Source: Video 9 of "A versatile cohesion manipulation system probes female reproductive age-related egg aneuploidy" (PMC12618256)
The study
The authors made knock-in mice in which the meiotic cohesin REC8 carries a C-terminal FKBP12(F36V)-mClover3 tag, so that it can be imaged and degraded on demand (with the compound dTAG-13 or with nanobodies). They film chromosomes in live oocytes and eggs to study how cohesion and other factors, such as actin, affect sister chromatids.

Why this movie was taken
It is the solvent (DMSO) control for experiments in which eggs receive the actin-disrupting drug Cytochalasin D, dTAG-13, or both. The egg is from a young REC8-FKBP12(F36V)-mClover3 female, matured in vitro and arrested in metaphase II. Grey is H2B-mScarlet, which marks chromatin; REC8, actin and the spindle are not shown. There is one panel. Neither caption nor labels name the separate bright objects. Confocal stacks (about 40 µm deep, 1.5 µm steps) were taken every 6 min; the printed clock runs from 0 (start of imaging) to 300 min. Scale bar 10 µm.

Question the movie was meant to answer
How do the chromatids of a control metaphase II egg behave over time, in arrangement and spread?

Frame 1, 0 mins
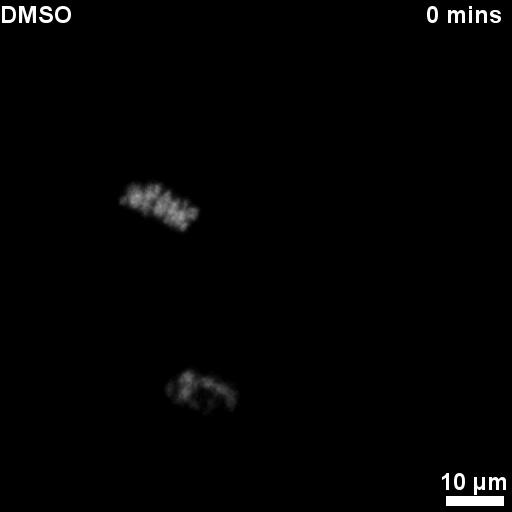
The egg is holding its chromosomes on a metaphase II plate, the state in which a mouse egg normally waits for sperm. H2B-mScarlet shows a compact, knobbly band about 14 µm long and 5–6 µm wide, with no chromatin clearly detached from it. The knobs are probably individual chromosomes or overlapping groups, but single chromatids cannot be resolved here.

A mouse egg at this stage normally carries 20 chromosomes, each a pair of sister chromatids joined near the centromere by REC8 cohesin, which shugoshin–PP2A protected from separase in meiosis I. Spindle microtubules pull sister kinetochores toward opposite poles, and cohesion resists, so the pairs balance at the equator. Cytostatic factor, through EMI2, blocks the APC/C and so keeps separase inactive until fertilisation.

The dimmer, hollow, irregular chromatin mass about 30 µm away is probably the first polar body's set, discarded in meiosis I; the unlabelled cell outline leaves this unproven.

In this DMSO control, tagged REC8 should stay intact and actin undisturbed. The movie therefore asks how much chromatids shift or scatter over five hours when cohesion still holds, the baseline for judging REC8 loss and actin disruption. The tight plate is consistent with intact cohesion, although REC8 itself is not shown.

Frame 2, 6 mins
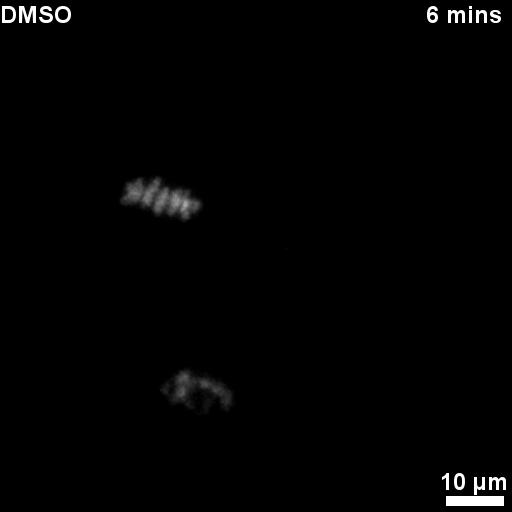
The egg keeps its metaphase II plate intact while the whole plate tilts by roughly 10°, with its midpoint shifting only about a micrometre. The chromosomes turn together and the plate stays about 14 µm long with no chromatin detached, which suggests that the spindle is swivelling as a unit rather than single chromosomes moving. The putative polar body chromatin drifts slightly without a matching turn, so rotation of the whole egg in the imaging plane is a poor explanation. The cause may be forces from cortical actin or cytoplasmic flow on the spindle, but neither is labelled.

The plate now shows several parallel bars lying across it, probably chromosomes or overlapping groups. This orientation fits sister chromatids under tension toward opposite poles while still joined by centromeric cohesion. The clearer gaps need not mean that chromosomes have moved apart, because a slight turn in depth could reveal them. Nothing here indicates anaphase or sister separation.

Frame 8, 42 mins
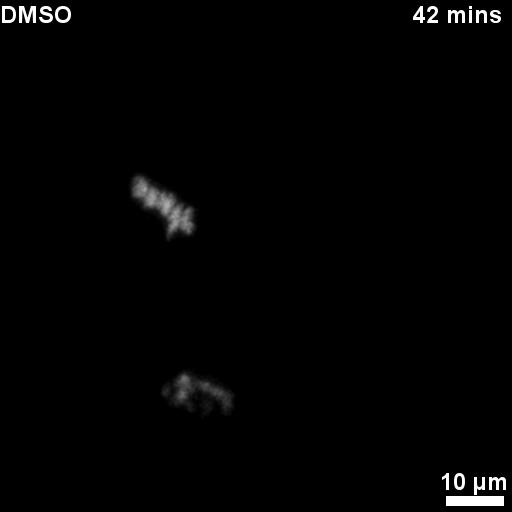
The egg stays arrested in metaphase II while its spindle probably rocks rather than turning steadily: over 36 minutes the plate swings about 25°, in the opposite direction to the tilt seen at 6 minutes and well past its starting angle. Nearly 10° of this comes in the last 6-min step. The putative polar body chromatin barely changes orientation, which strengthens the case against simple rotation of the whole egg in the imaging plane. The main band also looks narrower, typically about 4.5 µm instead of just over 5, while its length stays near 14 µm, perhaps because the plate has turned more edge-on.

Within the plate, individual chromosomes or arms seem to make small, reversible excursions. Projections stick out on both sides near 18 minutes and are largely drawn in by 30, another appears at 36, and one now reaches about 2 µm from one end of the plate. They probably reflect chromosomes shifting along the spindle or loose arms splaying, since arm cohesion is normally lost in meiosis I. All stay connected to the plate, so a control egg's outline fluctuates without evident sister separation; the newest projection's fate is still open.

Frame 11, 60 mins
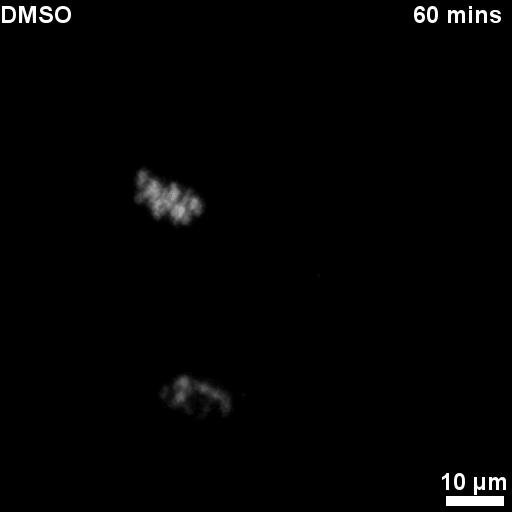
The egg remains in metaphase II arrest, but its plate now looks broader and more loosely packed: the typical width of the band rises from about 4.5 to 6 µm, reaching 7 µm across projecting arms, while its length stays roughly 13 µm and no chromatin detaches. Much of the broadening appears by 48 minutes, as the plate turns back about 10°, undoing part of the swing seen at 42; the putative polar body chromatin keeps its orientation. The spindle has therefore probably turned partly in depth. If the image projects the stack, a tilt of only about 10° could widen a disc of this size that much by revealing chromosomes on its near and far sides. Real scattering along the spindle axis could also contribute, since arms or chromosomes project from the opposite side at 54 minutes and are partly drawn back by 60, while one end of the plate stays forked.

The projection from 42 minutes is no longer distinct by 48, lying in line with a bar across the plate, which argues against a sister chromatid escaping. The plate's breadth alone therefore says little about cohesion loss.

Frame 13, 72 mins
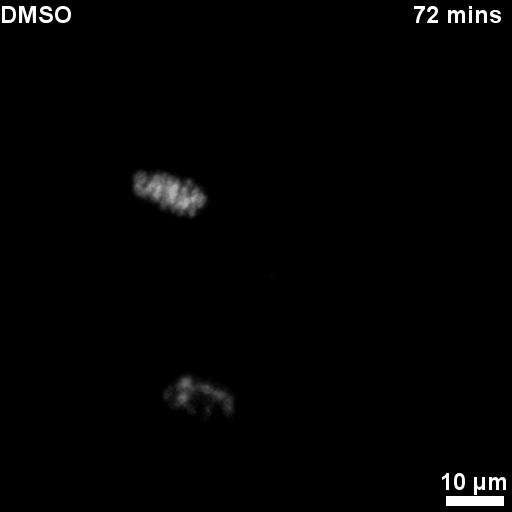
The egg draws its metaphase II plate back into a more even band, so the looser packing seen at 60 minutes was temporary. The change is more in order than in size: the span falls by less than 1 µm, to about 6 µm, while the plate stays about 13 µm long. One end is still forked at 66 minutes. By 72 the fork has closed up and bars lie fairly regularly across the plate, with no chromatin detached.

The reversal argues against progressive scattering, but does not by itself prove that cohesion held: in actin-containing mouse eggs with partly degraded REC8, about 62% of misaligned single chromatids returned to the equator within three hours (PMC9858517). The spindle may have turned back toward edge-on, or chromosomes may have been recentred by balanced pulling on still-joined sister kinetochores; both could contribute. Some reorientation is visible, since the plate turns back another 10°, mostly after 66 minutes, while the putative polar body chromatin keeps its orientation. The control egg's plate can therefore loosen and tighten within minutes, without visible sister separation.

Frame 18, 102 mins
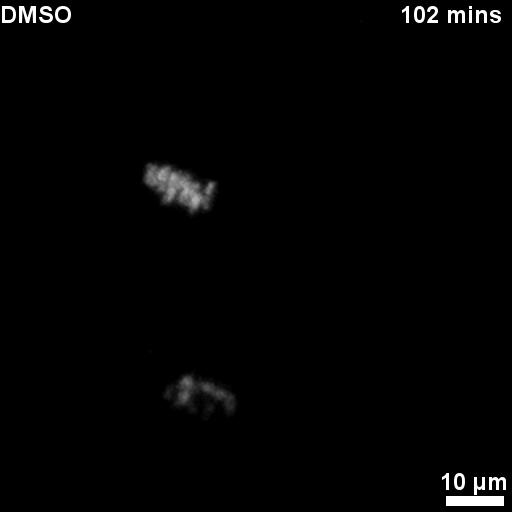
The egg stays in metaphase II arrest while its plate flexes and recovers, which shows that the chromosomes do not always move as one rigid block. By 84 minutes the plate is pinched in the middle, fans out at one end, and has swung about 15–20°. By 90 it is bent and has swung back about 10°; by 96–102 it is straighter, with little further change in angle. It remains about 13 µm long, and the putative polar body chromatin barely changes. Groups of chromosomes may be shifting along the spindle, or the spindle may be twisting partly in depth.

At 96 minutes the plate is at its broadest in this interval, about 7 µm typically, and a notch separates two lobes at the fanned-out end. By 102 a bar about 4–5 µm long stands slightly apart there, roughly parallel to the other bars and still touching the plate at its base. It is probably one chromosome at the rim with its sisters facing opposite poles. The lobes could be those sisters or two chromosomes, but no piece moves poleward alone, so sister separation is not evident.

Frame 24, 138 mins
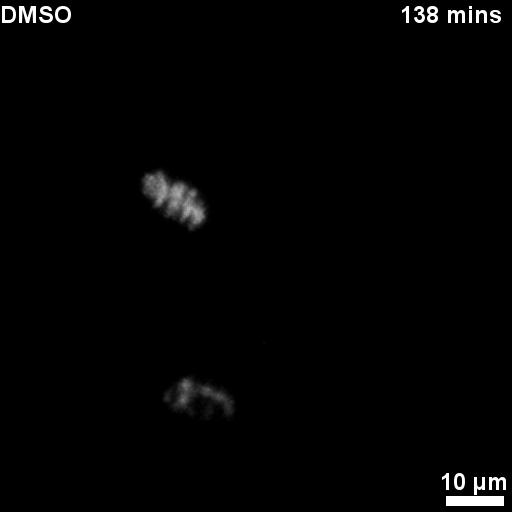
The egg holds its chromosomes in metaphase II, and the bar that stood apart at the plate's rim at 102 minutes rejoins its neighbours instead of escaping poleward. It lies close to them by 114. From 108 a tip shows on the opposite face of that end, and by 120 a bar about 6–7 µm long, the same chromosome or a neighbour, projects there. This projection is largely drawn in by 132, as expected if still-joined sisters are pulled back and forth between opposing kinetochore fibres.

A small knob beside the other end at 126–132 has merged into a short bar by 138; it may be an arm or a chromosome briefly off the equator.

The plate turns roughly 10° between 126 and 138, mostly by 132. In the last step it turns only a few degrees but shifts nearly 2 µm toward the putative polar body chromatin, which barely moves, so the spindle has probably moved as a unit. The plate is now about 12–13 µm long, with clefts between three groups of bars. A partial turn in depth could expose these gaps, so they do not show sister separation.

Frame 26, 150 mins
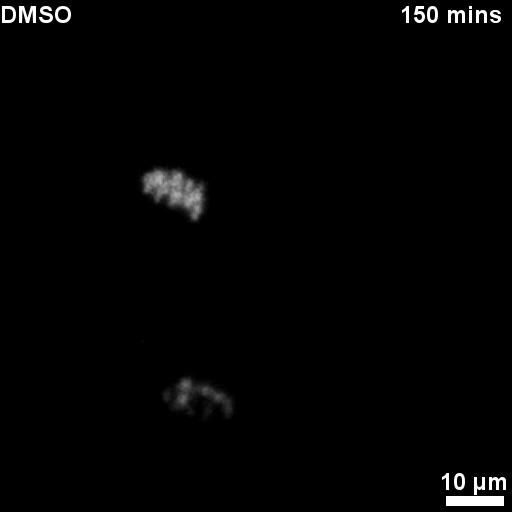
The egg remains in metaphase II arrest, and its plate moves back just over 1 µm from the putative polar body chromatin, undoing much of the approach seen at 138 minutes. The plate also turns back about 8° over the two 6-min steps, while the putative polar body chromatin stays almost still. The spindle is therefore probably shifting back and forth rather than travelling steadily toward one place.

The clefts between the three chromosome groups narrow by 144 minutes and largely close by 150. This supports reading them as temporary gaps, exposed by a turn in depth or by small chromosome shifts, rather than as lasting scatter. The knob near one end stands out again at 144 as a short bar on the face toward the putative polar body, and is shorter by 150.

At the other rim, a bar about 6–7 µm long now crosses the plate and extends about 2 µm beyond that same face. It may be one chromosome stretched or displaced along the spindle, or two overlapping ones. It remains continuous with the plate, so there is no clear sister separation; whether it is drawn back in is still open.

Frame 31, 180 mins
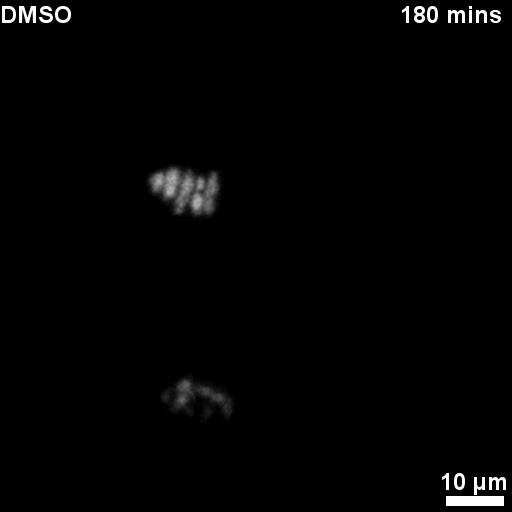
The egg stays arrested in metaphase II, and its chromosomes go through their most marked loosening so far before partly re-ordering. The rim bar left open at 150 minutes stands out much less by 156, so it did not escape poleward. At 156, however, a lobe about 2 µm across stands almost clear of the plate near that rim, on the face away from the putative polar body, joined only by dim chromatin. It could be one sister reaching poleward or the end of a chromosome turned in depth; by 168 it lies in line with a bar again.

By 162 the plate is ragged, spanning about 9 µm: a different bar reaches about 3 µm beyond the face away from the putative polar body, and another projects at the rim. The first is largely drawn in by 168; the rim bar projects again at 174 but lines up with its neighbours by 180.

The plate now shows about five parallel bars, spanning roughly 7–8 µm at one end but only 3–4 µm at the other. This wedge probably reflects a partial turn in depth or chromosomes held at slightly different positions along the spindle. One bar is still pinched into two unequal lobes, the smaller probably the one that stood off at 156. They remain nearly touching, so sister separation is not shown.

The plate also shifts nearly 2 µm, mostly along its length, while the putative polar body chromatin barely moves, consistent with continued spindle wandering.

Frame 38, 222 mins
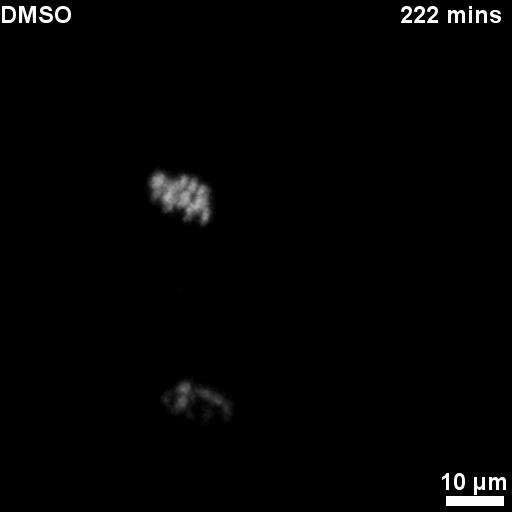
The egg stays arrested in metaphase II and evens out the wedge seen at 180 minutes, another loosening that reverses. The broad end remains splayed through 186–192, with paired lobes and a notch at the rim. By 204 the plate is a compact block, and at 210 about five bars lie side by side at fairly similar levels. The two unequal lobes never moved apart toward opposite poles, which weakens any reading of them as separating sisters. Balanced pulling on joined sister kinetochores, a partial turn in depth, or both could restore this order.

At 216 a bar reaches about 2 µm toward the putative polar body, and by 222 two short tips project near that end, still continuous with the plate; whether they retract is open. Over this last step the plate swings about 15–20° while the putative polar body chromatin keeps its orientation. The bars still lie roughly across the plate, as expected if the spindle swivels with its chromosomes.

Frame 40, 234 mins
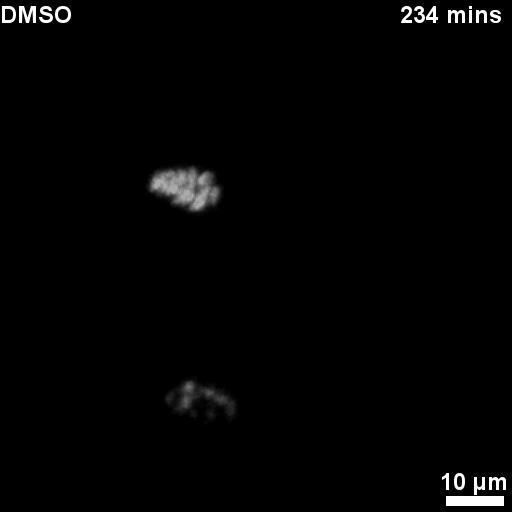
The egg remains in metaphase II arrest and reverses most of the swing seen at 222 minutes. By 228 the plate angle has turned back about 20°, the two tips toward the putative polar body no longer stand out, and the plate is a broad block about 7 µm across with small internal gaps. The putative polar body chromatin keeps its orientation, so the spindle is probably rocking, with a partial turn in depth exposing more of the chromosome disc.

By 234 one end has tightened to about 4 µm while the other stays splayed, restoring a wedge like the one at 180 minutes. At the broad end, a cleft sets off short, oblique lobes about 2–4 µm long. They may be sisters facing opposite poles or neighbouring chromosomes. The lobes still adjoin the plate, so loss of cohesion is not evident, but whether the cleft closes is open. The plate also moves about 1.5 µm away from the putative polar body chromatin, in keeping with back-and-forth spindle wandering.

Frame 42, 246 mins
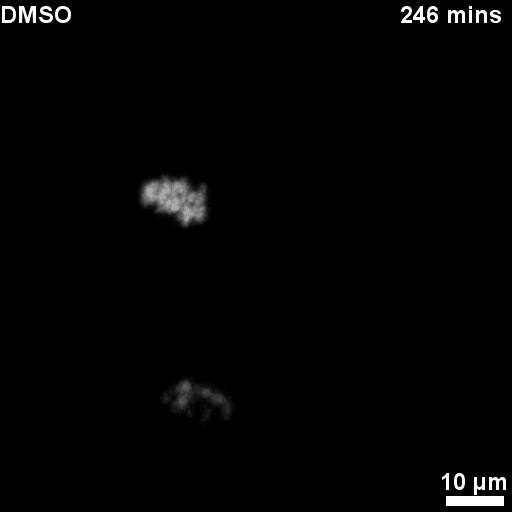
The egg stays arrested in metaphase II, and the cleft that set off short lobes at the plate's broad end at 234 minutes does not widen into a separation. By 240 those lobes have largely merged with their neighbours, while a gap shows deeper in the plate. That gap has mostly filled by 246, so neither opening looks like sisters moving steadily apart.

The plate is now stepped: the chromosomes at its broad end sit about 2 µm nearer the putative polar body than the rest, and a thin tip, probably an arm or one chromosome's end, projects about 1.5–2 µm the opposite way at the rim. The group may be displaced along the spindle, or the spindle may be partly turned in depth. Everything remains connected; whether the step evens out is open.

The whole plate also moves about 2.5 µm, mostly after 240, partly toward the putative polar body chromatin. That chromatin shifts only about 0.5 µm, so the spindle is probably still wandering, now reversing its earlier retreat.

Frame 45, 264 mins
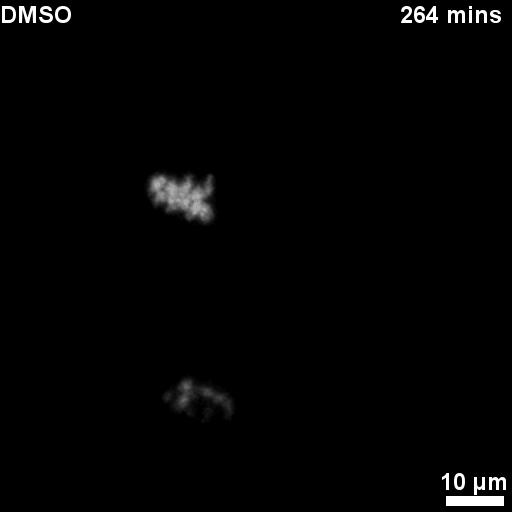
The egg stays in metaphase II arrest and largely evens out the step seen at 246 minutes, but one rim of the plate is now more splayed. By 252 the displaced group is closer to level with its neighbours. The plate's angle dips by less than 5° and then returns, so it ends this interval oriented much as it began. An in-plane swivel therefore explains little of the change; chromosome movement or a turn in depth is more likely.

The thin tip at the rim has not been drawn back: it lengthens by 258 into a bar about 4 µm long, pointing away from the putative polar body, and keeps that position at 264. A second projection, about 2 µm long, appears nearer mid-plate at 258 and shortens slightly. The rim bar is dimmer than the plate, consistent with one chromosome, arm or chromatid with little overlapping it. A cleft now flanks it, but its base still joins the plate, so sister separation is not shown; whether it returns is open. The plate drifts about 1–1.5 µm, mainly sideways, while the putative polar body chromatin barely moves.

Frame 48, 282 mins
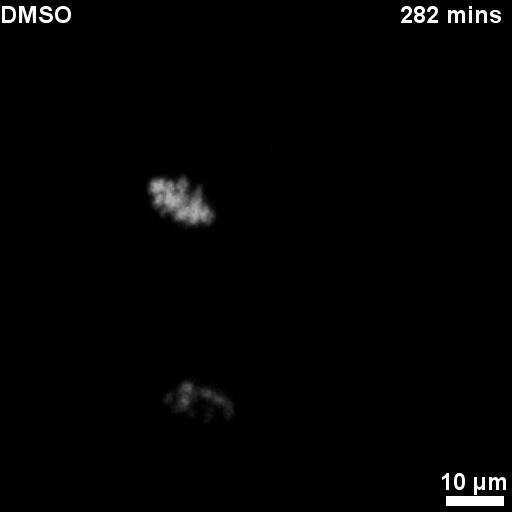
The egg stays arrested in metaphase II and partly reincorporates the rim bar left open at 264 minutes, so that bar again fails to behave like a chromatid escaping poleward. By 270 it is shorter and closer to its neighbours, and by 276 its base is broadly merged with the plate. At 282 what is probably the same bar remains as a tapering tip about 3 µm long, roughly 2 µm further in from the rim. This fits a still-joined pair or a loose arm being drawn toward the equator, although a partial turn in depth could also shift it in projection.

The plate briefly bows at 276, leaving a hollow facing the putative polar body that fills by 282. A deep cleft then opens on the opposite face between the bar and a mid-plate projection. The plate also slants about 10° more steeply while the putative polar body chromatin hardly changes, so continued spindle swivelling probably contributes. All chromatin remains connected; whether the new cleft closes is open.

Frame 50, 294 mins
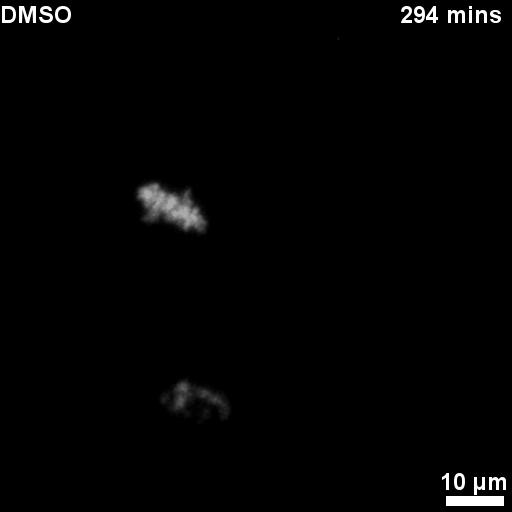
The egg stays arrested in metaphase II and closes the cleft left open at 282 minutes, tightening its chromosomes into a narrower band. By 288 the mid-plate projection is largely drawn in, and what is probably the old rim bar shortens to a tip about 2 µm long. By 294 the main band is roughly 5 µm wide and 13 µm long, so the cleft was not the start of sister separation.

Meanwhile, near the other end, a new projection appears at 288 on the face toward the putative polar body. By 294 it is broader, dim and about 2–3 µm long. It is probably a loose arm or one chromosome briefly off the equator; its base still joins the plate, but whether it is drawn back is open.

The plate angle barely changes, so an in-plane swivel does not explain this remodelling; chromosome movement or a turn in depth could. After 288 the plate moves about 1–1.5 µm, partly toward the nearly still putative polar body chromatin, consistent with continued spindle wandering.

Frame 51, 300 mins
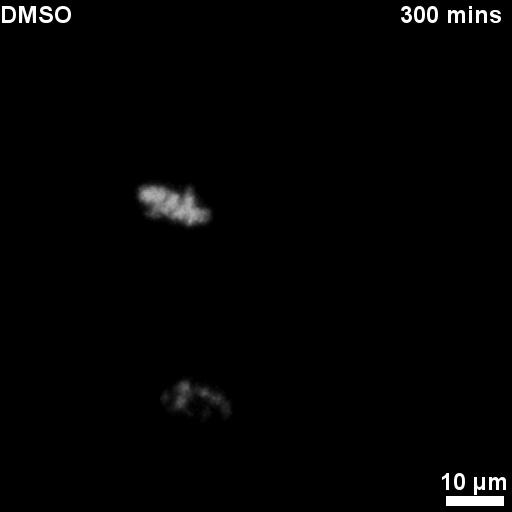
The egg ends the five hours still in metaphase II arrest, with its chromosomes in one plate about 13 µm long and no chromatin detached. In this last step the plate turns back about 5° while the putative polar body chromatin stays still, in keeping with continued spindle swivelling. The dim projection left open at 294 minutes shortens to roughly 1.5–2 µm, so it is being drawn in or partly hidden by a turn in depth. On the opposite face, what is probably the old rim bar becomes thicker, brighter and about 3 µm long beside a notch, but stays joined to the plate; its fate lies beyond the movie.

Across the movie, the control egg's plate rocks, wanders and repeatedly loosens and tightens, without progressive scatter or visible anaphase. Its overall spread grew in mid-movie, most at 162 minutes, and has now returned to about the starting value. This fits joined sisters balanced between opposing microtubules, with REC8 cohesin probably holding them. Brief protrusions or broadening alone would therefore be weak evidence of cohesion loss; sustained scatter would be more telling.

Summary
A mouse egg awaiting sperm balances each pair of sister chromatids at the metaphase II plate. Microtubules pull sister kinetochores toward opposite poles, centromeric REC8 cohesin resists, and cytostatic factor keeps separase inactive. Only chromatin (H2B-mScarlet) is visible here, so this mechanism comes from other work.

The control egg held one connected plate from 0 to 300 min, about 12–14 µm long, but the plate was never static. It turned back and forth by 10–25° in several episodes and shifted by 1–2.5 µm in both directions, while the putative polar body chromatin stayed nearly still. The spindle therefore probably rocked and wandered within the egg. The plate also loosened and tightened: forked at 60 min and even by 72; ragged and at its broadest, about 9 µm across, at 162; wedge-shaped at 180 and level by 210; stepped at 246 and deeply cleft at 282, then narrow by 294. Overall it was loosest in mid-movie, when it was also slightly shorter, and its spread at 300 min matched that at 0. Bars projecting up to about 4 µm were mostly drawn back, although two projections remained at 300 min. Chromosome movement and partial turns in depth could both contribute.

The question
The movie answers partly. At plate level the answer is clear: control chromosomes stay together for five hours, with fluctuations but no progressive scatter, fully detached chromatin or anaphase. The nearest to detachment is a lobe at 156 min, joined only by dim chromatin and back in line by 168. The frames at 0, 72 and 300 min show the persistent plate; 156–168 min show its loosest arrangement, and later frames show recovery. In the study's dTAG-13 movie, by contrast, compact pieces leave the plate from 24 min, one lies over 10 µm away by 48, and five are free at 300. This contrast fits maintained cohesion here.

Individual chromatids are not resolved, kinetochores and REC8 are unlabelled, and overlap could hide a separated pair within the plate. Return to the plate is not proof of cohesion, since single chromatids often realign in actin-containing eggs with partly degraded REC8 (PMC9858517). Turns in depth blur any measure of spread. One control egg cannot show typical behaviour: in the study's other DMSO movie (Supplementary Video 5), small pieces stood up to about 5 µm clear of the plate at 65–105 min, then rejoined it. Replicates are needed.

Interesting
1. The plate rocks and drifts back and forth while the putative polar body chromatin barely moves. Actin-dependent flow toward the polarised cortex helps hold the metaphase II spindle off-centre (PMC8448345), and may push it here. However, the plate in the one Cytochalasin D movie rocks by a similar amount, about 4° per step, while drifting somewhat less. So actin may matter more for drift than for rocking; confidence is low with one egg each. Labelling tubulin and actin and tracking both poles in 3D with and without the drug would test this.

2. Single bars protrude and are usually drawn back within about 6–40 min, often near the plate's rim. Rim chromosomes may be less evenly pulled, or simply easier to see there. Confidence is moderate for reversibility and low for a rim effect. Kinetochore labels, faster 3D imaging and tracking of sister distance would separate chromosome excursions, loose arms and spindle turns.

3. The putative polar body chromatin keeps its hollow shape but dims gradually, by about 30% in displayed signal over five hours, while the plate brightens by a similar fraction. The study's other movies show the same opposite trends to varying degrees, so degradation peculiar to this egg is unlikely. The egg may keep adding new H2B-mScarlet to its chromosomes while bleaching goes unreplaced in the polar body; movement in depth or display clipping could contribute. Confidence is low. Measuring raw integrated H2B signal through the full stack, with a DNA dye and with translation blocked, would test this.

